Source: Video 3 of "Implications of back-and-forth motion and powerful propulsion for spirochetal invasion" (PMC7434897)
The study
Leptospira are thin spiral bacteria, about 20 µm long and 0.14 µm wide, that move using two flagella lying beneath the outer membrane, one at each cell end. The authors film single cells where liquid meets a gel, as a stand-in for host skin exposed to contaminated water, and separately measure swimming force with optical tweezers.

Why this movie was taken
Most experiments use L. kobayashii; this one shows another non-pathogenic species, L. biflexa strain Patoc I, in the same kind of chamber. Motility buffer and 1% agar lie side by side between glass slide and coverslip. Dark-field microscopy, no fluorescent marker: objects that scatter light look bright on a dark background. Single panel; printed labels mark Agar (top), Border (line) and Liquid (bottom). The methods give recording at 250 frames per second; the playback speed of this file is not stated, and many frames are repeats. No clock or scale bar. The species comes from the supplement's list and cannot be checked from the frames.

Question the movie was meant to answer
How do L. biflexa cells move at the border between liquid and agar?

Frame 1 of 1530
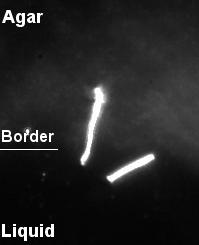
Leptospira swims by rotating its own body. A flagellum anchored near each end lies under the outer membrane, wrapped against the helical cell cylinder, and each motor is driven by ion flow across the inner membrane. Work on swimming Leptospira shows the leading end gyrating as a spiral and the trailing end as a hook, while the coiled cylinder between them rolls the opposite way and acts as a screw. Because the two motors can change direction, a cell can reverse without turning around. In liquid the screw slips; a gel mesh can give it something to push against, but can also trap it. The experiment asks which effect wins when L. biflexa meets 1% agar.

One cell now straddles the border, with most of its body on the agar side and one end still in liquid. Its agar-side end is kinked and broad, which could be a hook or spiral end, or a tip bent by the gel. The second cell lies almost straight on the liquid side, with one end close to the hazy gel edge. Strong scattering hides the fine coils. A single frame cannot tell whether either cell is swimming, rotating in place or stuck, or whether the first is entering or leaving the agar.

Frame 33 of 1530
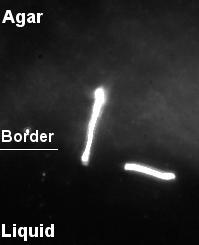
The free cell is swimming through the liquid beside the gel rather than entering it. It advances end-first by somewhat under half its body length, away from the straddling cell, while its axis swings steadily from pointing into the agar edge to pointing slightly away from it. Its ends bend and straighten as it goes, consistent with flagellum-driven gyration. The turn probably comes from uneven drag or contact at the gel edge, or from unequal thrust at the two ends. Flow is less likely, because the straddling cell's free tip in the liquid is not swept along; the small particles cannot help here, since they do not even jitter and are probably stuck to the glass.

The straddling cell makes no clear net progress. Its agar-side end alternates between kinked and rounded, and its liquid-side tip shifts slightly, so it is probably still rotating with its body held in place. The recurring change argues against a tip permanently bent by the gel. Whether the gel blocks its advance or its two ends are working against each other is not yet clear.

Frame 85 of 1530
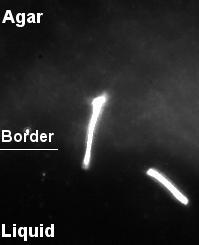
The free cell keeps swimming end-first and turns further into the liquid, so meeting the gel edge has not led to entry. It advances by a little under half its body length, and its axis swings gradually away from the border, then more sharply at the end. Its trailing tip bends toward the gel, then away from it, then straightens, as expected if a bent end is gyrating and seen from different sides. Because the sharpest turn comes as the cell draws away from the agar, direct contact with the gel is a weaker explanation. A change in the shape or thrust of one end is probably enough, though drag from the glass could contribute.

The straddling cell still makes no clear progress. Its agar-side end stays mostly rounded, then kinks sharply again, so it is still flexing, probably driven by its motor. Its liquid-side tip extends slightly further at that moment, too little to call a backing-out.

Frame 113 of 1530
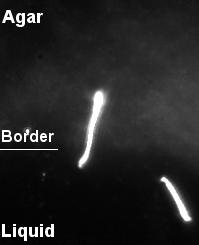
The straddling cell may be switching direction in place. Both of its ends first shift toward the liquid, by roughly a tenth of its length, then return toward the agar, leaving little net movement. As it returns, the kinked agar-side end becomes rounded and the straight liquid-side tip bends sideways and stays bent. In swimming Leptospira, a spiral leading end and a hooked trailing end accompany directional movement, so a motor change that redirects thrust into the gel is plausible. Rotation seen from changing angles or elastic recoil of the agar could also contribute, and the rotation direction cannot be read here.

The free cell swims about a third of its length deeper into the liquid, turning further from the border, but nearly stalls at the end. Its trailing tip bends to one side, straightens, flares toward the other, then bends back, supporting continued gyration. The stall therefore probably reflects poorly matched thrust or slip rather than stopped motors; a reversal is not yet established.

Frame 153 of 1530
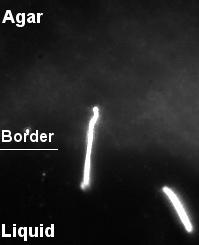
The straddling cell is now backing out of the agar, so the gel had not permanently trapped it. For most of the interval it held its position with a rounded agar-side end and a bent liquid-side tip, so any thrust into the gel produced no entry. Then, at the very end, it shifts abruptly by roughly a quarter of its length toward the liquid. As it moves, the agar-side end becomes a narrow kink and the liquid-side end straightens. This looks like the two ends exchanging roles, so a motor reversal that makes the liquid-side end lead is probable. Release of a snagged tip could add to the suddenness. Flow is unlikely because the free cell, lying loose in the same liquid, does not make the same jump.

The free cell resumes slow travel, about a fifth of its length further into the liquid with little turning, while its body bends and straightens. It has therefore not reversed, and its earlier stall was brief.

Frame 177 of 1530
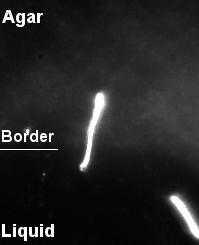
The straddling cell reverses again and drives back into the agar, so its retreat was only one leg of a shuttle. It first slips slightly further toward the liquid with its agar-side end still kinked. As the direction flips, that end becomes broad and rounded, and the cell then advances by about a quarter of its length while its straight liquid-side tip bends into a small hook.

This is the mirror image of the retreat and fits known Leptospira swimming, with a spiral end leading and a hook trailing, so both motors probably switched rotation. Elastic recoil of the gel is now less likely, because the advance continues after the shape change and is strong again at the end. The earlier "backing out" was therefore a brief reversal. Whether the cell is entering new gel or retracing its own path is unclear.

The free cell swims on into the liquid and starts to leave the field, its trailing tip still flexing, with no reversal.

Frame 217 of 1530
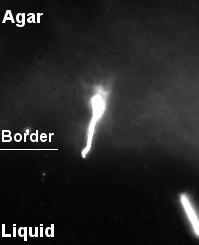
The straddling cell keeps pushing into the agar, and its leading end now probably dives or coils within the gel rather than threading straight ahead. Progress is slow for most of the interval, then the liquid-side end draws sharply toward the border, by roughly 15% of the cell's length overall. The agar-side end hardly advances in the plane. Instead it swells and gains a diffuse halo that spreads ahead of it, as expected if part of the body tilts out of focus. Agar fibres deflecting the tip up or down, or thrust from behind buckling it against the mesh, could each shorten the visible cell this way.

The trailing tip repeatedly straightens and bends again, consistent with a gyrating hook, so the drive into the gel has not reversed.

The free cell's visible end flexes and swings sideways, with almost no lengthwise progress and a slight drift back toward the border late on. It has stalled again, but with its far end out of view, a reversal cannot be established.

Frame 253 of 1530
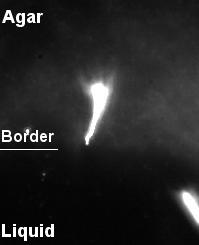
The straddling cell has now drawn its whole visible body past the marked border, so at this spot the 1% agar does not keep L. biflexa out. It pauses briefly, then moves in with increasing speed, covering about a fifth of its visible length. This time both ends advance together, which weakens the earlier idea that the body was buckling against a blocked tip. The trailing tip straightens and then kinks again as it crosses, consistent with a hook still gyrating behind the cell.

The leading end broadens, and the blur spreads back along the body, so more of the cell is probably tilting out of the focal plane. It may be following a pore or softer path in the gel, or sliding between the agar and the glass; the movie cannot separate these.

The free cell's visible end bends and flares with little net travel, so it is still gyrating without effective thrust.

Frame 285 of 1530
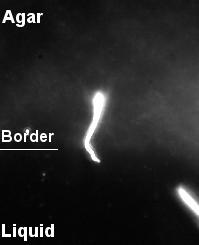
The straddling cell has reversed again and backed partly out of the agar, so its full crossing of the border was only another leg of the shuttle. Its liquid-side end re-emerges by roughly a quarter of the visible body length, quickly at first, with a brief hesitation, then hardly moves. The agar-side end retreats less while its halo shrinks, so body that had tilted out of focus is probably returning to the focal plane.

The body bend stays close to the agar edge while the tip beyond it lengthens, as if the cell slides through a fixed curve. A path held by the gel, perhaps the one it entered by, would explain this. A hook-shaped end formed by the flagellum is the alternative. Unlike the earlier retreat, the leading tip does not straighten, so end shape alone is a weaker guide to motor direction here.

The free cell's end swings and edges slightly back toward the border, too little to establish a reversal.

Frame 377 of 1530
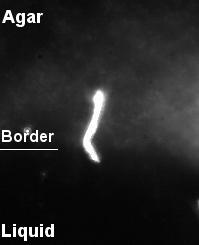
The straddling cell is now pausing with its liquid-side end outside the agar, so its retreat has stopped without becoming an escape. Neither end makes clear net progress, and the bend at the gel edge stays in place. The pause is probably not a motor stop, because the liquid-side tip keeps alternating between pointed, blunt and forked while the middle of the body hardly changes. The gel is more likely holding the body while the two ends produce opposing or ineffective thrust; in other work, Leptospira with matching ends, both spiral or both hooked, rotate without travelling [PMC8837006]. The agar-side end looks narrower by the end and the liquid-side part thicker, but small particles blur at the same time, so a focus change explains much of this. It is weak evidence for a role swap between the ends or for the body levelling out.

The free cell recovers from its stall and swims out of view, still heading away from the border. Its trailing tip flares as travel resumes, then becomes compact, consistent with renewed gyration, and the cell moves off by roughly a quarter of the other cell's visible length. The earlier backward drift was therefore not a sustained reversal. Its encounter with the gel edge ended in departure without visible entry.

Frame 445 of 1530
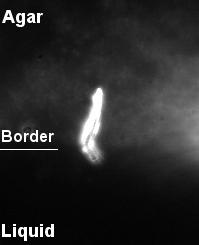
The straddling cell stays paused, held across the border with its liquid-side end still outside the agar and the bend at the gel edge unchanged. The small side-bulge on its agar-side tip comes and goes, so that end is probably still gyrating without producing net travel.

The cell's tilt is now clearer. As the focal plane shifts, the agar-side end sharpens and narrows while the liquid-side part broadens and splits into parallel fringes. Nearby particles fade into rings at the same time, so the doubling is defocus rather than a folded body, a second cell or division. Because the two ends sharpen at different focal depths, the body must slope through the chamber. This supports the earlier idea that the leading end tilted as it entered, probably along an oblique path in the gel or beside the glass. The earlier thickening of the liquid-side part is therefore not evidence of a role swap between the ends.

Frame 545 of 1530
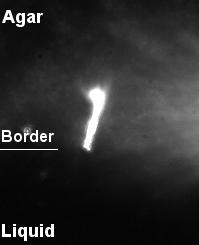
The straddling cell ends its pause and drives back into the agar, so the gel had been holding it without permanently trapping it. For most of the interval the body stays put while its agar-side end changes from blunt to rounded and then curls sideways into a small hook. Then, late and abruptly, the liquid-side tip draws up to the border and the visible body shortens by roughly a quarter.

The agar-side tip barely advances in the plane but swells and regains its halo while a nearby particle stays similarly focused, so body is probably moving out of plane, as during the earlier entry. The switch from hook to broad end fits a motor change making this end lead, though release of a snag could add to the suddenness.

The bend at the border disappears because the tail is drawn up to the place where the body had been turning, leaving nothing beyond it to bend, while the body ahead keeps to the same line in the gel. That is what a path held by the gel predicts, although a hook at the cell's end that straightened at the same moment could look alike. The trailing tip is nearly straight, so shape alone does not settle motor direction.

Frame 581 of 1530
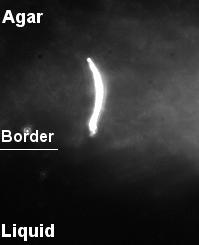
The cell makes another brief reversal and then enters the agar along what looks like a new route. It first edges a little further in with its leading end still swollen and haloed. It then backs out quickly until its liquid-side tip lies beyond the border again, while the agar-side end narrows and loses its halo. After a short hold it drives forward, first fast and then slower, by about a third of its visible length. Both ends advance together, so this is real translocation rather than tilting.

The leading tip now stays slender and sharp as it pushes past its earlier limit, so it is travelling closer to the focal plane than on its previous entry. Backing up probably freed it from an oblique or blocked path and let it find a softer one. The body follows in a smooth arc, perhaps steered by the gel.

The bend at the border returns as the tail slides out and vanishes as the tail is drawn back in, so a gel-held path gains further weight. On the way out the agar-side end is briefly kinked, as a trailing hook should be, but the slender leading end on the way in again shows that end shape is an uncertain guide to motor direction here.

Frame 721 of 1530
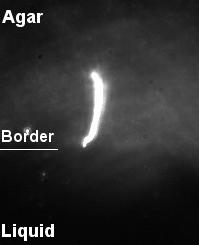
The cell makes its deepest entry so far, stalls there, then reverses and backs out to the border, so even whole-body entry is followed by another turn of the shuttle. It first slides about a sixth of its length further in, both ends moving together, then gains no ground for much of the interval. Its slender leading tip meanwhile keeps flicking between straight, bent and blurred while the body behind it lies still. The motors are therefore probably still turning, and either the mesh ahead is too tight or the two ends push against each other. The retreat covers about a third of the cell's length without the cell turning round, as expected if both motors switch direction.

Midway through backing out, the cell lies almost exactly on the curve it followed on its way in. It is therefore probably retracing a track in the gel, with the body's shape set largely by where it lies rather than by travel direction. As the tail reaches the border, however, it turns to the side opposite to its earlier bend, so the cell is starting out by a different exit. By the end the agar-side end is blunt and haloed, perhaps a hook forming at the trailing end, but tilt could look similar.

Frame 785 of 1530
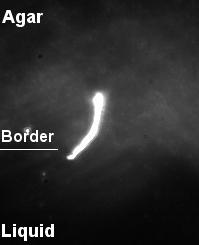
The cell finishes backing out, then parks across the border again with its motors probably still turning. It first slides quickly by about a quarter of its length, putting its liquid-side tip back outside the agar, then makes almost no net progress. The agar-side end meanwhile changes from notched to rounded, kinks sharply, tapers and rounds again, and the liquid-side tip alternates between blunt, ringed and pointed. This supports continued gyration at both ends without useful thrust, and argues against stopped motors. The gel may be resisting the body, or the two ends may be pushing against each other.

During the slide, the agar-side tip moves back along the curve the body had just occupied, which strengthens the idea of a track in the gel. The bend stays in place while the part beyond it lengthens, but that part now points to the opposite side from the previous retreat. The cell has therefore left the old line near the border, perhaps through a different opening or because the free tail swung round before it met the liquid.

At the very end, the liquid-side tip narrows into a small hook while the agar-side end is rounded. Both tips have been changing shape throughout the pause, so this could be one phase of gyration and does not by itself show a motor switch.

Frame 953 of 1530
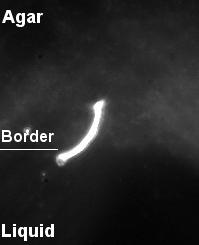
The cell ends its pause by backing further out of the agar in two abrupt, small steps. It first holds position with a broad, haloed agar-side end, while its liquid-side tip bends, blunts, briefly looks forked and bends again. That tip is therefore probably still gyrating in the liquid without moving the body. Then, almost at once, the agar-side end kinks and emerges narrower, and the liquid-side tip reaches out by about a tenth of the cell's length; body that had been tilted out of focus has probably levelled out. A second long hold follows, with the liquid-side tip still flicking, before both ends jump toward the liquid by somewhat under a tenth of the length.

As the cell makes that last step, its leading liquid-side tip shows a small ring and its trailing agar-side end kinks sharply. This fits a spiral leading end seen partly end-on with a hook behind, so both motors may have switched. A tip tilted out of focus could also look ringed, although nearby particles look unchanged. Long holds broken by sudden steps suggest that the gel resists the body until thrust briefly wins or a snag lets go. The body stays on the same curved line throughout, as expected if the gel guides it.

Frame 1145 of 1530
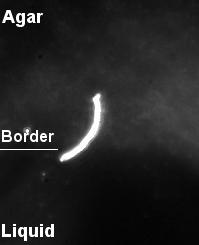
The cell cancels its small retreat with equally small steps back into the agar, then stalls across the border again, so the backing-out was another short leg of the shuttle. Early on, the agar-side tip moves in by somewhat under a tenth of the cell's length and the liquid-side tip draws in slightly; after that, net position barely changes.

Just before the first step, the liquid-side ring fades and the kinked agar-side end straightens. Before the second, the liquid-side tip flicks sharply to one side. Nearby particles look unchanged, so a general focus change is unlikely. A motor switch that exchanged the spiral and hooked ends is plausible, although release of a bent tip could give the same small recoil.

During the stall, the liquid-side tip alternates between hooked and straight while the agar-side end becomes notched again. The motors are therefore probably still turning, with gel resistance or opposed thrust from the two ends preventing travel. The body itself keeps to the line it held before and during the retreat, so it is probably confined by the gel while only its ends move freely.

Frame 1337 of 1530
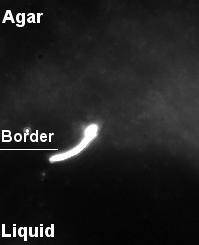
The stalled cell backs out of the agar in a few quick jerks, further than before, then probably begins another reversal, so it has still not settled on leaving. For most of the interval it stays in place, and its liquid-side tip keeps alternating between straight and hooked, so that end is probably still gyrating. It then slides roughly two fifths of its length toward the liquid, following the line its body already occupied. As it does, the liquid-side tip straightens and the agar-side end curls into a tight hook that appears first on one side and then on the other, as expected if both motors have switched and a gyrating hook now trails.

By the end, the liquid-side tip draws back toward the border by over a quarter of the cell's length, while the agar-side end swells and gains a halo without moving forward in the plane. The visible cell shortens by about a quarter, so this is not simple translocation in the focal plane. Nearby particles stay similarly sharp, favouring tilting or coiling of the agar-side end. Similar swelling accompanied earlier inward drives, so thrust back into the gel is plausible, perhaps pushing the body against the mesh, but no clear advance of the leading end has followed yet.

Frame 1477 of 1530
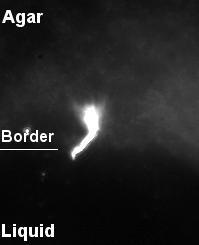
The cell has now driven back into the agar, but only after one more short retreat, so the swelling noted last time did not lead straight to entry. It first holds with its liquid-side tip hooked. It then extends quickly into the liquid by about a quarter of its length while the agar-side end narrows and loses its halo, probably as tilted body levels out. The direction then flips: both ends move inward, quickly at first, then more slowly. Translocation into the gel is therefore real, and a motor reversal is likely.

The agar-side tip kinks as the drive begins and then leads past its former position. The body bends near where that tip had been, consistent with the gel guiding the cell along a turned path. Late on, the liquid-side tip draws in sharply and hooks again while the leading end swells and its halo spreads. Nearby particles stay similarly sharp, so that end is probably tilting or coiling within the mesh, with a gyrating hook behind.

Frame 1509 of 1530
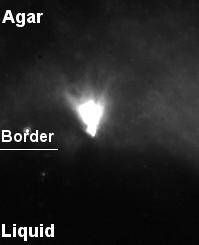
The cell now drives its whole visible body into the agar, completing the inward leg. Its trailing tip draws in slowly at first, then faster, and ends well inside the border. That tip passes around the bend while the bend stays nearly in place, so the rear appears to follow the path taken by the body ahead. This strengthens the idea of a gel-guided track over a fixed kink in the cell.

The leading end advances only slightly in the plane, yet the visible cell shortens by roughly 40% as that end swells into a fan-shaped halo. Nearby particles stay similarly sharp, so much of the body is probably plunging steeply out of focus, through a pore or beside the glass; coiling against the mesh remains possible. The trailing tip alternately hooks and straightens, consistent with continued gyration, although rounding the bend could contribute. No reversal is visible, but earlier full entries were followed by retreat, so this one need not be final.

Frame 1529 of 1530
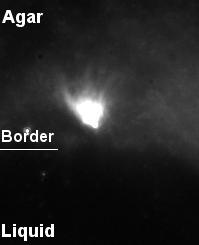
The cell draws the rest of its tail into the agar and then stalls, so the movie ends with it inside the gel but not shown to be staying there. The trailing tip moves inward quickly, hooking sideways once, then stops and slips back very slightly, too little to call a reversal. The leading bright edge stays put while the visible body shortens by about a quarter and its halo spreads to one side. Nearby particles remain similarly sharp, so the body is probably still tilting out of focus or coiling where its front meets resistance; true depth of entry cannot be read.

Over the whole movie, this L. biflexa cell crosses the border by repeated forward and backward legs, apparently without turning round, which fits switching of both flagellar motors. Reversal probably lets it free itself and try again, while the gel guides and resists the body. The free cell swam away instead, so contact with agar does not ensure entry, and two cells cannot show a species-wide preference.

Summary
Leptospira swims by rotating a flagellum under the outer membrane at each end. From other work, a spiral end leads, a hook trails and the coiled body turns as a screw; switching both motors reverses the cell without a turn, and cells with matching ends rotate without travelling [PMC8837006]. Here the coils and rotation direction are unreadable, so motor states are inferred from movement and end shape.

The free cell swam beside the agar, turned into the liquid, stalled, drifted slightly back and then left by frame 377 without entering. The straddling cell shuttled: out by frame 153, in by 177, wholly past the border by 253, partly out by 285. It paused through 445, then pushed in by 545 and, after a short reversal, further by 581. It went deeper, stalled and backed out by 785, lingered at the border through 1145, and then slid about two fifths of its length out before turning inward again by 1337. By 1509 its whole visible body was in the agar, where it stalled by 1529. During the long pauses the tips kept changing shape while the body lay still, so the motors were probably turning without useful thrust. Playback speed is unknown, so real durations cannot be given.

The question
The movie answers this partly. One L. biflexa cell moves at the border by repeated forward and backward legs along its own axis, with pauses, and can pass wholly into 1% agar, at least as seen in projection (frames 253, 545, 581–721, 1509–1529). Entry was reversible until the last, whose outcome is not shown (retreats by 285, again between 545 and 581, and by 785). The other cell swam past and away (frames 33–377), so meeting the gel edge does not ensure entry. Motor switching is the likely cause of the reversals but is not seen directly; in other work, polymer solutions make Leptospira change between swimming and rotating in place more often [PMC8837006]. Two cells, with one already straddling at the start, cannot give entry rates, a species-wide preference or a comparison with L. kobayashii.

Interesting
First, reversal may work as an escape and search move. After backing up, the cell passed its earlier limit with a slender tip near the focal plane (frames 545–581). Confidence is moderate, from one cell. Comparing reversal rate and entry success across agar concentrations, ideally with a mutant defective in switching, would test it.

Second, the gel may hold a track that the cell retraces. Inside the gel edge the body kept to one line, within about 5% of its length, whether entering, pausing or retreating (frames 33–1337), and its tail rounded a nearly fixed bend (1477–1509). The part beyond the border did change, turning to opposite sides in 445 and 785, so the exit was not fixed. Confidence is moderate, because a body adhering to the glass could also slide along its own line; Leptospira can crawl on surfaces without slipping [PMC8837006]. Beads in the agar and repeated tracking could separate a lasting channel from surface crawling.

Third, the leading end swells and the visible cell shortens during several entries (217, 545, 1509–1529), suggesting steep tilting or coiling against resistance. Out-of-plane movement is likely; coiling is uncertain. Fast three-dimensional imaging of labelled cells would distinguish them and show whether the route lies in agar or beside the glass.

